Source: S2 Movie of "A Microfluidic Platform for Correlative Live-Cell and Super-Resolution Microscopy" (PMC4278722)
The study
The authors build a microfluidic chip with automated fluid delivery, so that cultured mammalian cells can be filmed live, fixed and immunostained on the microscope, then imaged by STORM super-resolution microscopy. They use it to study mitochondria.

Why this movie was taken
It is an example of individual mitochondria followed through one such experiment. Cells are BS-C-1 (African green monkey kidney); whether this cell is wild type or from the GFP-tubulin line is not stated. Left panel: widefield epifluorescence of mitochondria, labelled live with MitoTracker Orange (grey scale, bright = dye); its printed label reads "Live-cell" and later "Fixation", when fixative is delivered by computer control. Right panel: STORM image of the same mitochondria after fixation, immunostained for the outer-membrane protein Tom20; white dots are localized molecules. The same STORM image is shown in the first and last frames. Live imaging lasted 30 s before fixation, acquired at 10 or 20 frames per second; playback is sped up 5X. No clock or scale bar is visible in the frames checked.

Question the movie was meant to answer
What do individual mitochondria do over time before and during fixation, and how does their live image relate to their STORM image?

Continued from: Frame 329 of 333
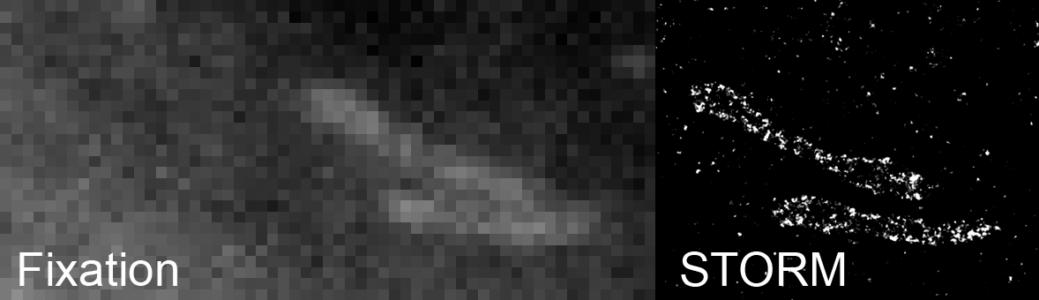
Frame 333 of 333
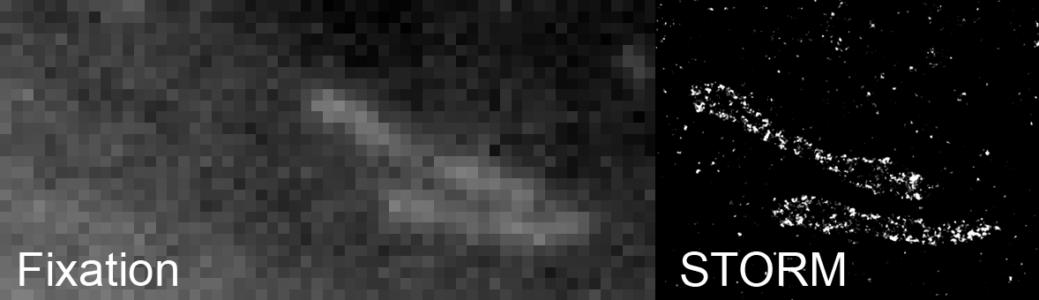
The two mitochondria do not visibly change over these last few frames. Their ends, bends and stagger hold still, and both they and the diffuse dye around them vary only by flicker, so this interval adds nothing to the question of dye leakage. The continued stillness fits a crosslinked cell in which motors, tracks and membranes can no longer move.

Taken together, the live pair slid, folded, stretched and came apart at the rear shortly before fixation. The second mitochondrion then slid forward and perhaps shifted slightly more as fixative arrived, before both stopped in the arrangement Tom20 maps. The STORM image therefore records the last state of a rapidly changing pair, and its two separate outlines do not reveal their history. Whether Drp1 divided one organelle or two attached neighbours detached remains open; Drp1 labelling or a finer live view of the rear junction would be needed to decide.

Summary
Mitochondria are membrane-bound tubes that microtubule motors generally haul, while fusion and division proteins remodel them. Here MitoTracker Orange followed their interiors alive; Tom20 later mapped their outer membranes. No clock is shown; if the 30 s of live imaging fills frames 1 to 191, each frame is roughly 0.16 s.

The organelles began as an apparent single hooked filament (frame 1), then rearranged into a pair joined or overlapping at the rear (frame 49, about 8 s). One arm folded compactly while its partner straightened (frame 97, about 15 s), then re-extended by frame 111. These tip-led movements suggest motor pulling, but no motors or microtubules were visible. Between about frames 173 and 182 (about 28 s), the rear connection faded and parted, and the second mitochondrion slid forward. The fixation label appears at frame 192; one frame later the focus jumps. When the image sharpened again, near frame 209, the first mitochondrion was already in its final place; the second crept slightly farther and settled by roughly frames 217–228. Both then held still through frame 333, probably because crosslinking stopped motors and stiffened membranes. Between frames 222 and 235, the first lost nearly half its dye signal without blurring, probably as the membrane voltage collapsed.

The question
The movie answers partly. Before fixation, the mitochondria slide, bend, fold, stretch and part (frames 1–191). As fixative arrives, they blur and the second probably slides slightly farther; then both stop. Their fixed outlines and stagger match the STORM pair well (frames 209–333), so STORM captures the arrangement at arrest, not the earlier shapes. Tom20 also resolves two bodies where the dye signals still merge. The live record adds the history: this pair came apart shortly before fixation. It does not show whether one organelle divided or two neighbours detached, nor exactly when motion stopped, because the focus change hid frames 194–206.

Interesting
1. The rear connection transmitted movement (frames 58–65), then faded over about 1–1.5 s as it parted (frames 173–182). It could be a tubule drawn thin and divided under tension, as known in other cells (PMC10998583), or release of an adhesion or overlap. Parting is fairly certain; mechanism is not. Drp1 imaging and matrix photoactivation in one arm, testing whether label reaches the other, could distinguish these.

2. The outer ends repeatedly reversed, sometimes in opposite directions, and one arm folded and reopened within seconds (frames 80–111). Opposing motors or separate tracks could do this; so could moving microtubules, which pass their jitter to mitochondria in frog melanocytes (PMC10008531). I am confident in the motion, only moderately in motors. Image microtubules simultaneously, then acutely inhibit kinesin or dynein, or depolymerize microtubules.

3. Segments dimmed during stretching or bending and refilled without dividing (frames 49–65, 80–89, 97–111). Reversible thinning with matrix redistribution is possible, but depth changes could mimic it, so confidence is low. Fast three-dimensional super-resolution imaging with a matrix protein, an outer-membrane marker and a voltage dye would separate thinning, tilt and voltage changes.

